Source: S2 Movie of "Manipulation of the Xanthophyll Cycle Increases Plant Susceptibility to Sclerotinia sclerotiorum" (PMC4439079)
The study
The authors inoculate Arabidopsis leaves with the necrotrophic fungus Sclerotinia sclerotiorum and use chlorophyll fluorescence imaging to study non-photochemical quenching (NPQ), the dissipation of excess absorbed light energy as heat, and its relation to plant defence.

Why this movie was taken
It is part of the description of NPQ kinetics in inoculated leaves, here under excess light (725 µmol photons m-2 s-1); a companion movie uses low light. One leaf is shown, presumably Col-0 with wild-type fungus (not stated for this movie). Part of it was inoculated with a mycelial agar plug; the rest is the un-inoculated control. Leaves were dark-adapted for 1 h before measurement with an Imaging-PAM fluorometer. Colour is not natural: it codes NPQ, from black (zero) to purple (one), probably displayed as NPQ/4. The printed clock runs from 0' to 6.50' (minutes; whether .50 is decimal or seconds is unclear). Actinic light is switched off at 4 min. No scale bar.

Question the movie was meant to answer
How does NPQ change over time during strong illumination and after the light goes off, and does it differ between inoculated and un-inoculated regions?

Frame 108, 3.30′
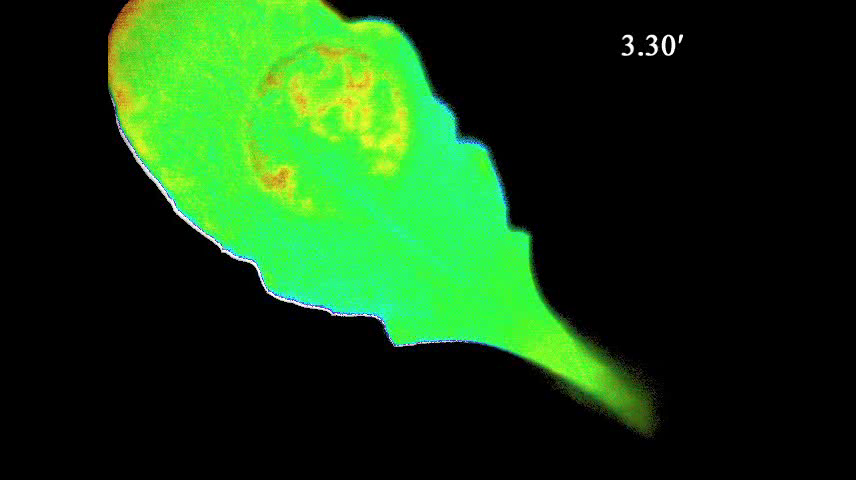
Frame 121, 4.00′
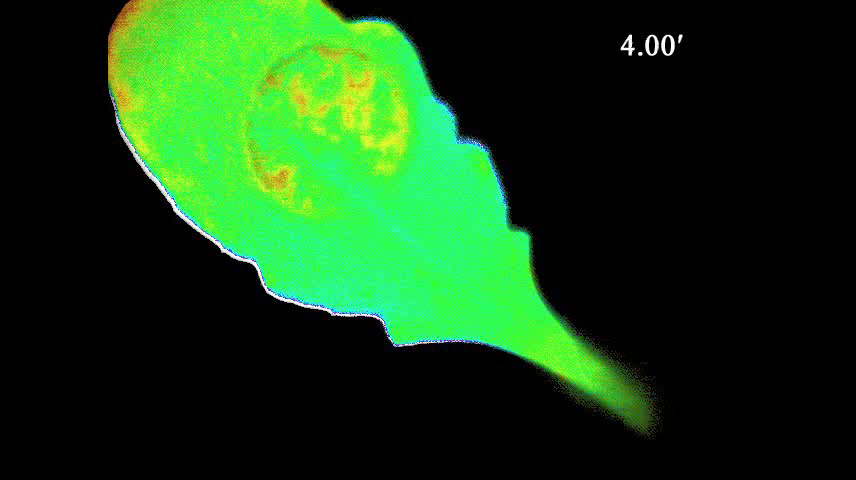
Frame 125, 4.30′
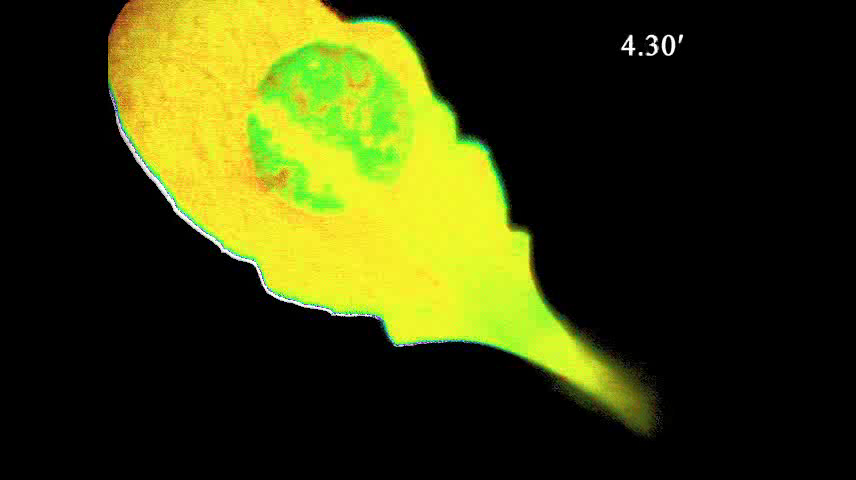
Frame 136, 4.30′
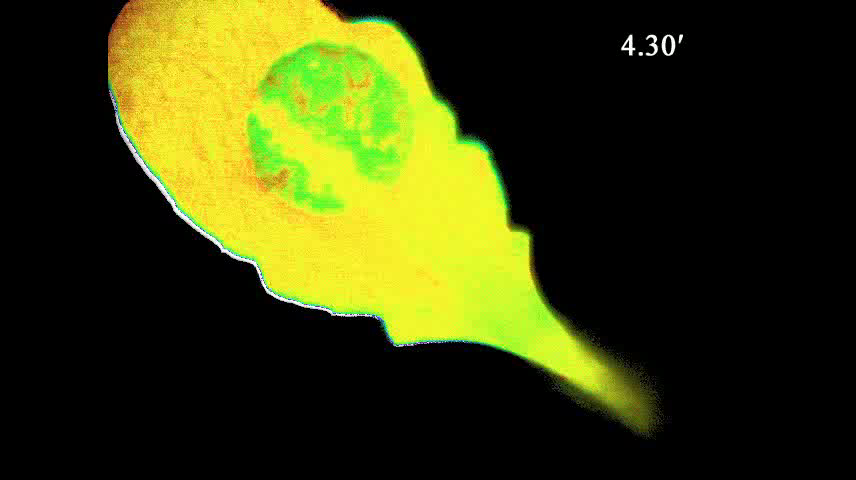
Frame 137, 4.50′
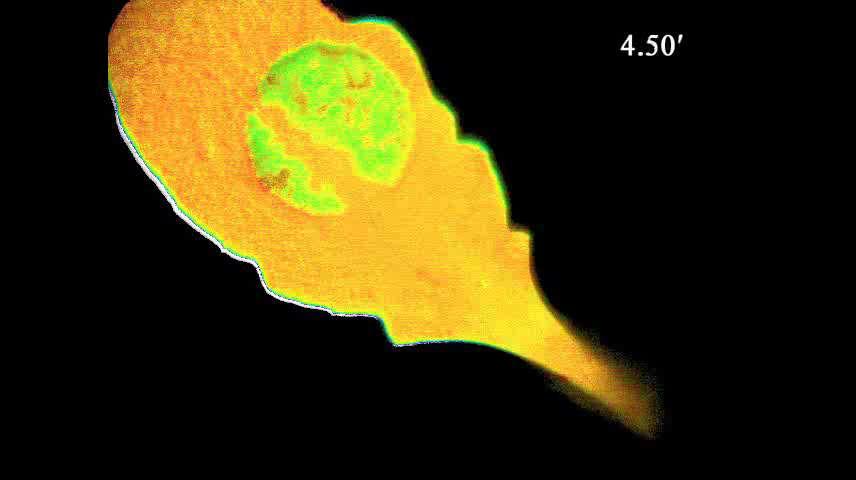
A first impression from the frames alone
NPQ appears to rise, not just persist, when the light goes off in much of the site. Seen: at 4.00′ much of this tissue reads in the middle or lower-middle of the NPQ scale, below the adjoining blade. At 4.30′, after lights-off, the same places appear to read a clear step higher, while the healthy blade falls. Part of the outer arc makes the same move and still seems above its lit value at 6.50′. My notes and summary described this only as weak relaxation; a true rise is a stronger and stranger claim. Known: pH-dependent quenching should fall in darkness as the proton gradient collapses. Lit NPQ in this tissue was creeping up only slightly per 30 s, so a little extra light after the 4.00′ reading should not explain it. Inference: maximal fluorescence may really drop in the dark. Candidates are acid entering or staying in the lumen (fungal oxalate, reverse ATP synthase action), dark reduction of plastoquinone with an unusually fast shift to state 2, or photosystem II centres that a saturating pulse no longer closes fully after the light stops. A background or pulse artefact specific to weakly fluorescing tissue is the main rival.

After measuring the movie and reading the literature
Infected tissue quenching falls slowly, not rises
When strong light goes off, fungus-inoculated leaf tissue loses its heat-dissipating state much more slowly than the healthy blade, so the patch looks as if it rises, although its measured colour falls slightly.

First, what could not be tested: the movie has no raw fluorescence, no image at 4.10', and only one leaf. Within those limits the claimed rise is not there.

The reader proposed that heat dissipation (NPQ) climbs when the strong light is switched off in much of the inoculated patch. I read hue as a monotonic measure of NPQ. Between 4.00' and 4.30' the larger lobe goes from 100 to 89 degrees and the smaller from 116 to 92, while healthy blade drops from 132 to 66. Sorted by its 20-second value, which is independent of the readings compared, the tissue falls in 6 of 6 classes. The slowest goes from 79.5 to 75.2, flat within each reading, and the green/red ratio falls too. None of 377 blocks rises by more than 5 degrees; the same test finds the lit creep of +3.5 degrees in 335 of 377. None of 48 rim sectors rises, or stays above its lit value at 6.50'.

Against this, 5% of pixels in the unfiltered site do rise, but 0.7% by more than 5 degrees, in clusters of 10 pixels at most. The leaf edge creeps during the run, and a forced 4-pixel shift lifts up to 12% of pixels by more than 5 degrees; every median still falls.

The likely source of the error is contrast: the blade turns from green to yellow and orange around a patch that hardly changes. That is inference.

What remains is seen and ordinary: quenching in this infected tissue relaxes slowly. The authors report it and plot it in Fig 2E. Their cause, oxalate acidity with lower ATP-synthase activity (S2 and S3 Fig) and zeaxanthin, is untested by this movie. Quenching that stays in darkness with zeaxanthin is discussed for Arabidopsis (PMC5727089).

One side result is separate. In the low-light S3 leaf, the weakest-quenching tissue steps up by 5-6 degrees at lights-off and then holds, while faster tissue falls; printed Fig 2C shows it, yet the averaged Fig 2F falls. The step is about the size of the preceding lit creep. S4 patches hint at the same but swing as much in the light. Inhibitor-treated leaves in the paper also drift upward into darkness. One leaf cannot separate extra quenching from incomplete pulse closure or a few extra seconds of light.

Verdict: the S2 rise is not real; slow relaxation is, and is already in the paper.

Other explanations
True rise at 4.30' in much of the S2 site: about 2%. For: S3 has a small rise in similar tissue. Against: 0 of 377 blocks above +5 deg, 0 of 48 sectors, 0 of 6 classes.
Brief rise lost before 4.30': about 4%, untestable in this movie. For: in S3 the step is already there at 4.10'. Against: the authors' mean falls at 250 s, though a mean of three leaves could hide local rises.
Registration hiding a rise: about 1%. For: the leaf edge moves during the run. Against: no jump at lights-off, and all 81 shifts tested leave a falling median.
Codec or colour decoding hiding a rise: under 1%. Against: values are flat within each reading and green/red agrees.
Reverse ATP-synthase pumping, fast state 2 and incomplete pulse closure were offered for a rise that is not seen here; none is tested.

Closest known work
PMC4439079 (source; passages read and figures viewed): nearest. Same: slower NPQ relaxation in Sclerotinia-inoculated tissue. Differs: no dark rise claimed. Nothing new is left for S2.
PMC5727089 (opened, passages): zeaxanthin-related NPQ that stays in darkness in Arabidopsis, and slower-relaxing qE in npq2; no pathogen, no dark rise in the passages read.
PMC4956672 (opened, passages): wounding signal lowers ATP-synthase activity, acidifies the lumen and raises NPQ in pea; a rise under continuing measurement, not at lights-off.
PMC5413553 (not opened; abstract opening): ATP-synthase control of lumen acidity and qE.
Six searches showed no title or opening reporting an NPQ rise at lights-off in infected leaf; a limited search.

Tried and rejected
Filtered difference map. Classes by 4.00' hue, exposed to regression to the mean, so replaced by 20-s classes. Late-hue site mask, a possible selection bias, replaced by the unfiltered hull. Blocks with the lit creep as positive control. Rim sectors, first incomplete and then full circle. Single frames and green/red ratio. Shifts of up to 4 px. Leaf-mask registration was dropped as proof of stillness because the mask may follow the fixed Fm image. In S3, blocking alone was rejected since green/red stays raised in the sharp last frames (1.149 against 1.021). Raw F and Fm', far-red, nigericin and mutant tests cannot be run on this movie.

